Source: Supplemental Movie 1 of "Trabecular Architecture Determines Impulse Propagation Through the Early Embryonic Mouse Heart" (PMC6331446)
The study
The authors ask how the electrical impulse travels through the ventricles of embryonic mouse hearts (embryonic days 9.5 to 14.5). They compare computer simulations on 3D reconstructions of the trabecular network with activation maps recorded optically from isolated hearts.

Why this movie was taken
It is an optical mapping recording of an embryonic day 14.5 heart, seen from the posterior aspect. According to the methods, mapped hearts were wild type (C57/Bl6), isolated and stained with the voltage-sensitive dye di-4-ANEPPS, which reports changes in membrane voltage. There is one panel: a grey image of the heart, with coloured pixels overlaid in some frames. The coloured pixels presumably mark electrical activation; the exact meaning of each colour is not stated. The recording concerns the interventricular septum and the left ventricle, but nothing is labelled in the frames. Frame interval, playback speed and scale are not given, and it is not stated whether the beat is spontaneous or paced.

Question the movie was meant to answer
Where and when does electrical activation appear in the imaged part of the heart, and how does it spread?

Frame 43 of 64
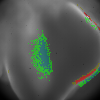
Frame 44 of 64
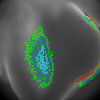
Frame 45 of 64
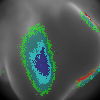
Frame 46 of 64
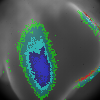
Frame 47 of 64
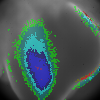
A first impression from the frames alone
The septum is activated obliquely from one edge, and rise, peak and fall keep the same order. Seen: the strip beside the larger ventricle becomes the first strong region (43-44). The strongest signal then shifts across the septum and apically (45-49). Loss starts as a notch at the basal larger-ventricle corner (48-49), and the last remnants lie on the smaller-ventricle flank and near the apex (51-53). Along the larger-ventricle border, the fall also runs base to apex. Inference: a wave travels obliquely away from the basal part of that border, not simply base to apex or apex to base. A single source blurred by light scatter would rise and fall together everywhere. Sources at different depths firing in turn remain possible.

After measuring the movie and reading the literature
Left heart chamber activates sideways from septal edge
In one recorded beat of one embryonic mouse heart, the main electrical signal starts along the edge beside the right ventricle and crosses the left-ventricular band within about two to three frames, an order the paper's own Figure 5 already maps.

What cannot be tested comes first. This is one beat of one heart, with no companion movie. Repetition, depth and the effect of blocking contraction are out of reach.

Within that beat the observation holds. A small flash at the septal base (frames 13-18) is followed about 30 frames later by a large flash along an elongated band. The colours decode exactly as stepped levels on a still background. In 73 of 73 pixel rows the side facing the right ventricle is earlier than the far side, and in 71 the middle lies between. The delay is about two frames, and it survives when brightness is held constant. Data simulated without delay do not reproduce it. Rise and fall show the same order once brightness is removed (partial r 0.40-0.77); without that step they seem unrelated. The spread is mainly sideways, with a weak apical component, and the extreme base of the edge is itself late. 'Oblique' overstates the tilt.

What causes the order is less certain. One delayed waveform beats a mixture of an early and a late waveform in 1,171 of 1,269 pixels, and simulations show that this test can tell the two apart. That favours a spreading upstroke. Yet the real data fit both models worse than the simulations did, so depth effects remain. Motion is visible at the outer borders, and I found no statement that contraction was blocked. The band shows no negative pixels in frames 36-60, which argues against large motion there but cannot exclude small motion.

Two parts of the first reading need narrowing. The authors label the activated area left ventricle, so 'across the septum' is not secure. And the fading is probably the end of the upstroke, not recovery, because the pulse matches the derivative peaks in Figure 5 and is far shorter than the action potential. That is inferred; the movie has no legend. Rise, peak and fall are then one fact, the upstroke's timing, and not three.

One result goes against this reading. In a shifted view, Figure 5's lower trace peaks about 4 ms before the second peak at the bundle-branch site. In the movie comparable sites are nearly simultaneous, and I cannot explain the difference.

The finding is not new. Figure 5's second-peak map of the same field shows the earliest patch on that edge and later times leftward and apically, though the text never words the direction. Alligator hearts show two-step upstrokes near the septum, and in postnatal mice septal activation is thought to begin where the left bundle splits. What remains is a measurement of a published map: sound, ordinary and low in interest.

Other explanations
1. One source blurred by scatter, spread from thresholds: predicts equal midpoints. Against: 73 of 73 rows ordered, null R2 at most 0.047. 3%.
2. Motion: for it, paired positive/negative colours at the outer borders from about frame 41 and no statement of contraction blocking found in the paper (search for motion, uncoupler, cytochalasin; blebbistatin). Against it, no negative pixels in the band in frames 36-60; this is indirect, since motion below threshold would be invisible. Late basal green (frames 53-56) may be motion. As main cause, 5%.
3. Two layers firing in turn and mixing: a strict two-waveform mixture is disfavoured by a calibrated test, but three or more layers or a graded depth contribution would look like a shift, and the excess residual leaves room. 12%.
4. Fading is electrical recovery: pulse too short against the paper's traces. Under 5%; it concerns only the meaning of the fall.

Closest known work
Nearest: PMC6331446 (source, opened). Same recording, same order mapped in Figure 5. Left as new: only the numbers (brightness-independent delay, shift versus mixture), nothing biological.
PMC5940360 (opened at passages): alligator heart; biphasic upstrokes give two maps for trabecular and compact layers near the septum (2 of 6 animals). Same: two-step upstroke. Differs: species; no sideways gradient in the passages read.
PMC7957598 (opened at passages): postnatal mouse; septal surface where the left bundle splits regarded as origin of septal activation. Differs: age, epicardial maps.
Not opened, listing only: PMC10154624. Cited older embryo studies (Rentschler 2001; Sankova 2012) were not found in the searches and not read.

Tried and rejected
Threshold-only spread (null). Two fixed waveforms mixing (calibrated simulation). Visible motion dipole in the band (none). Recovery reading. My first view that rise and fall do not share an order pixel by pixel was wrong: brightness hid it (partial r 0.40-0.77). The 4 ms reversed order in Figure 5's traces was not reproduced, nor explained. Searches on septal activation in embryos returned mostly clinical pacing papers.

